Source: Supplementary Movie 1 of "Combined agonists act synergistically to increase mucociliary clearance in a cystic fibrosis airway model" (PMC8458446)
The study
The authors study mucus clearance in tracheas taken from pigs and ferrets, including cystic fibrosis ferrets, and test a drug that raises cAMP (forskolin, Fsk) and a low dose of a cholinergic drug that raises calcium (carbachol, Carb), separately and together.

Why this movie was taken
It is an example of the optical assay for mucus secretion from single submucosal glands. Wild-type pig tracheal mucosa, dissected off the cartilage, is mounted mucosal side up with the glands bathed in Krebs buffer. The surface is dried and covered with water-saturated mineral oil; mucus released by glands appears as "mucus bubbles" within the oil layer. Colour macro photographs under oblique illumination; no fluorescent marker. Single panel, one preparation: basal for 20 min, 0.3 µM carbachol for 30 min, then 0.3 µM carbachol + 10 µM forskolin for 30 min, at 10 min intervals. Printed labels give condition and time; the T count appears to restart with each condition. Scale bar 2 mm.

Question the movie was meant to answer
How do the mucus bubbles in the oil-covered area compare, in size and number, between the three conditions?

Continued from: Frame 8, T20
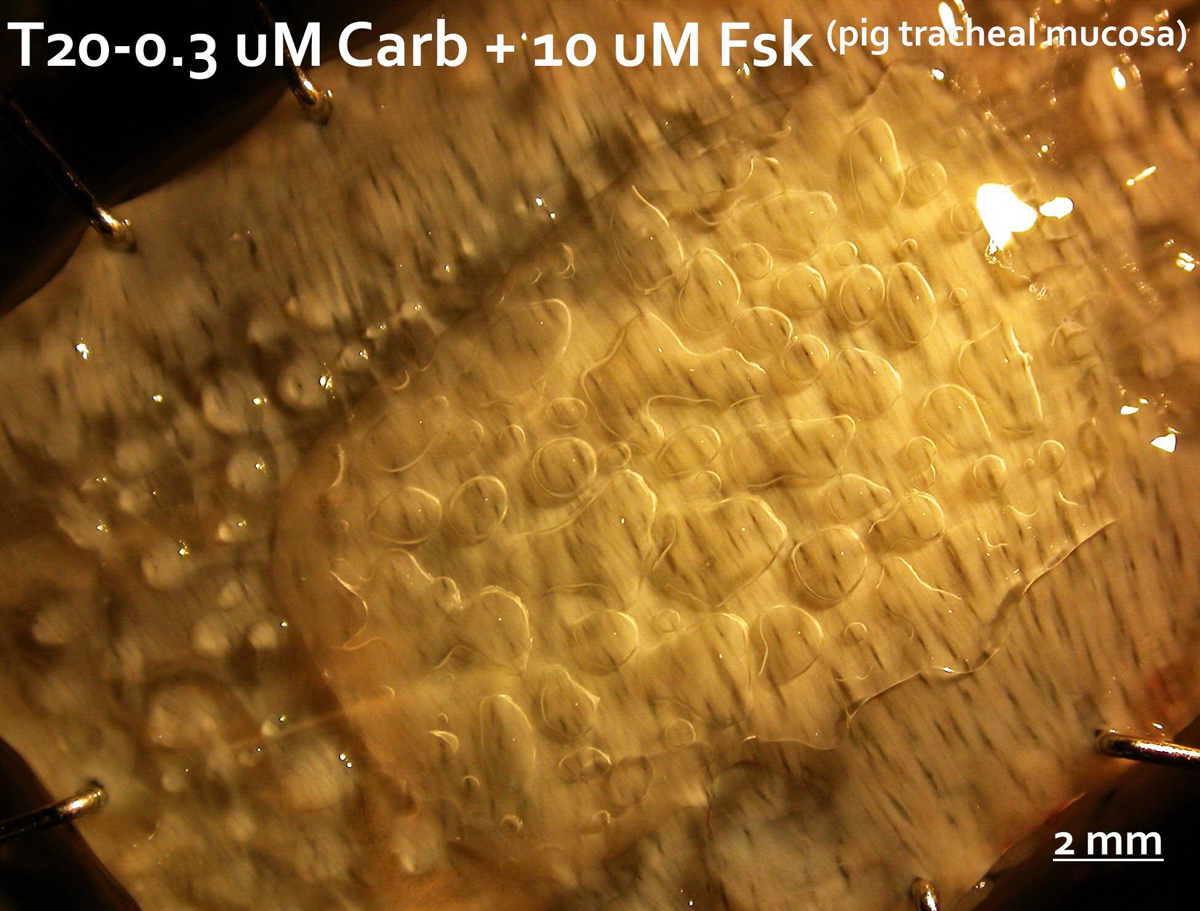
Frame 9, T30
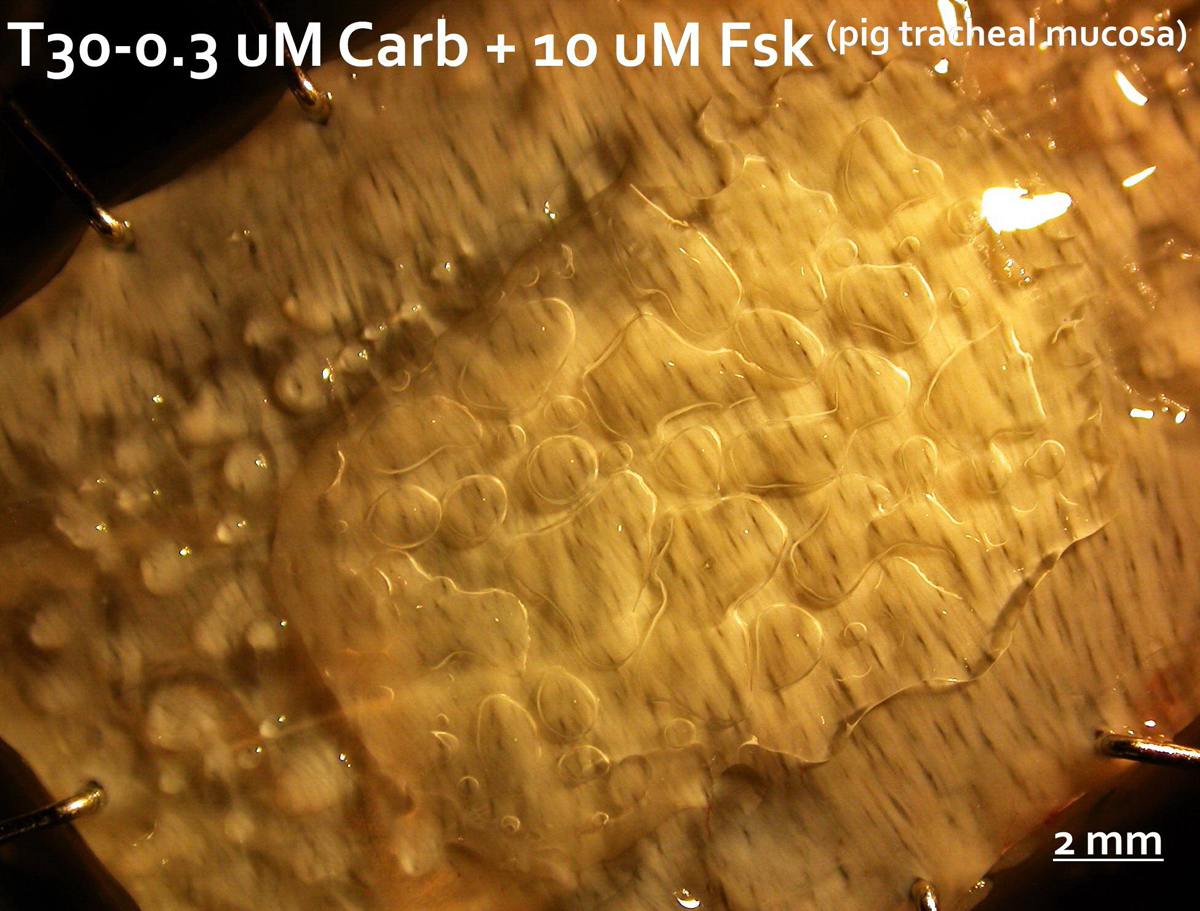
The glands keep secreting through the third 10 minutes of combined stimulation, and their mucus now runs together over much of the oil-covered mucosa. In the middle of the pool, one bubble that stays separate, though it already pools mucus from about three glands, widens from just over 1.1 to nearly 1.3 mm; if roughly hemispherical, that is about 10–17 nl/min, with no clear sign of fading. Elsewhere, swelling neighbours touch and fuse: pairs near the far end become single bubbles, and several mid-pool bubbles join lobed pools. Some enlargement is therefore fusion, which adds no new mucus. Two bubbles of roughly 0.4–0.5 mm hardly change, so output still differs widely between glands.

Mounds on the exposed mucosa persist, and beyond the rounded end a few broaden or join, which fits continuing output there; spreading and evaporation may offset it elsewhere.

Across the conditions, basal and carbachol bubbles stay mostly small and separate, while combined stimulation makes them large and fewer through merging. Sustained anion secretion, at least partly through CFTR, probably explains this, but synergy needs a forskolin-only comparison and the channel needs a blocker or CFTR-deficient tissue.

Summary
Submucosal glands secrete fluid and mucins through ducts onto the tracheal surface; under oil, this mucus collects as bubbles. In the basal period (0–20 min), the glands secreted slowly: scattered bubbles, mostly 0.1–0.3 mm wide at first, stayed in place and many widened, most in the first 10 minutes. During 0.3 µM carbachol (20–50 min overall), output rose little if at all: the clearest bubbles gained roughly half a nanolitre per minute on average in both periods, with no rise in the first 10 minutes and a modest, uneven one later. Within 10 minutes of adding forskolin (50–60 min), most glands secreted vigorously. Bubbles reached about 1 mm and began fusing, quiet sites began to deliver mucus, and mounds rose on much of the exposed mucosa. Secretion continued to 80 min, joining mucus into pools millimetres across, while a few bubbles stayed small. In other work, cAMP opens apical CFTR while calcium opens potassium channels that sustain the drive for anion exit; a second, CFTR-independent synergy appears at higher agonist levels (PMC5103292). Either or both could explain the jump, and no channel is visible here.

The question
Basal bubbles are numerous, small and separate. Carbachol leaves a similar pattern, with modest enlargement of some bubbles, much of it continuing basal growth, and a few newly distinct ones. Carbachol plus forskolin makes bubbles far larger; by T30 fewer separate outlines remain because neighbours merge, so the lower number does not mean fewer active glands. The movie answers this size comparison clearly, but gland number only partly, because fusion and faint bubbles prevent reliable counting. Basal T20, carbachol T20 and combined T10 show the contrast best; combined T30 shows the merging. One preparation with no forskolin-only period cannot establish synergy, or separate the drug sequence from elapsed time.

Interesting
Neighbouring glands respond very differently: one small bubble near the rounded end widens from about 0.2 to 0.3 mm by the end of the basal period and then hardly grows to combined T30, while others become pools. Its early growth argues against a trapped droplet; the gland may be small, obstructed or poorly responsive. The difference is clear, its cause uncertain. Locating each duct, then sectioning the tissue and staining for CFTR and muscarinic receptors, could separate these.

Secretion may be somewhat faster early. In mid-pool, three bubbles of about 0.2–0.4 mm fuse into one about 1 mm wide in the first combined interval, and it reaches nearly 1.3 mm over the next 20 minutes. If hemispherical, it gains about 25 nl/min at first and 10–17 nl/min later, perhaps as stored fluid or mucus empties. Confidence is low, because flattening or further fusion would change the volumes; one-minute imaging from the side would test it.

Many merged pools keep lobed or tailed outlines rather than rounding up. Viscoelastic mucus strands or pinning to the surface could hold these shapes. The shapes are clear, the mechanism a guess. Collecting mucus for rheology and mucin staining, with saline droplets as controls, could distinguish them.

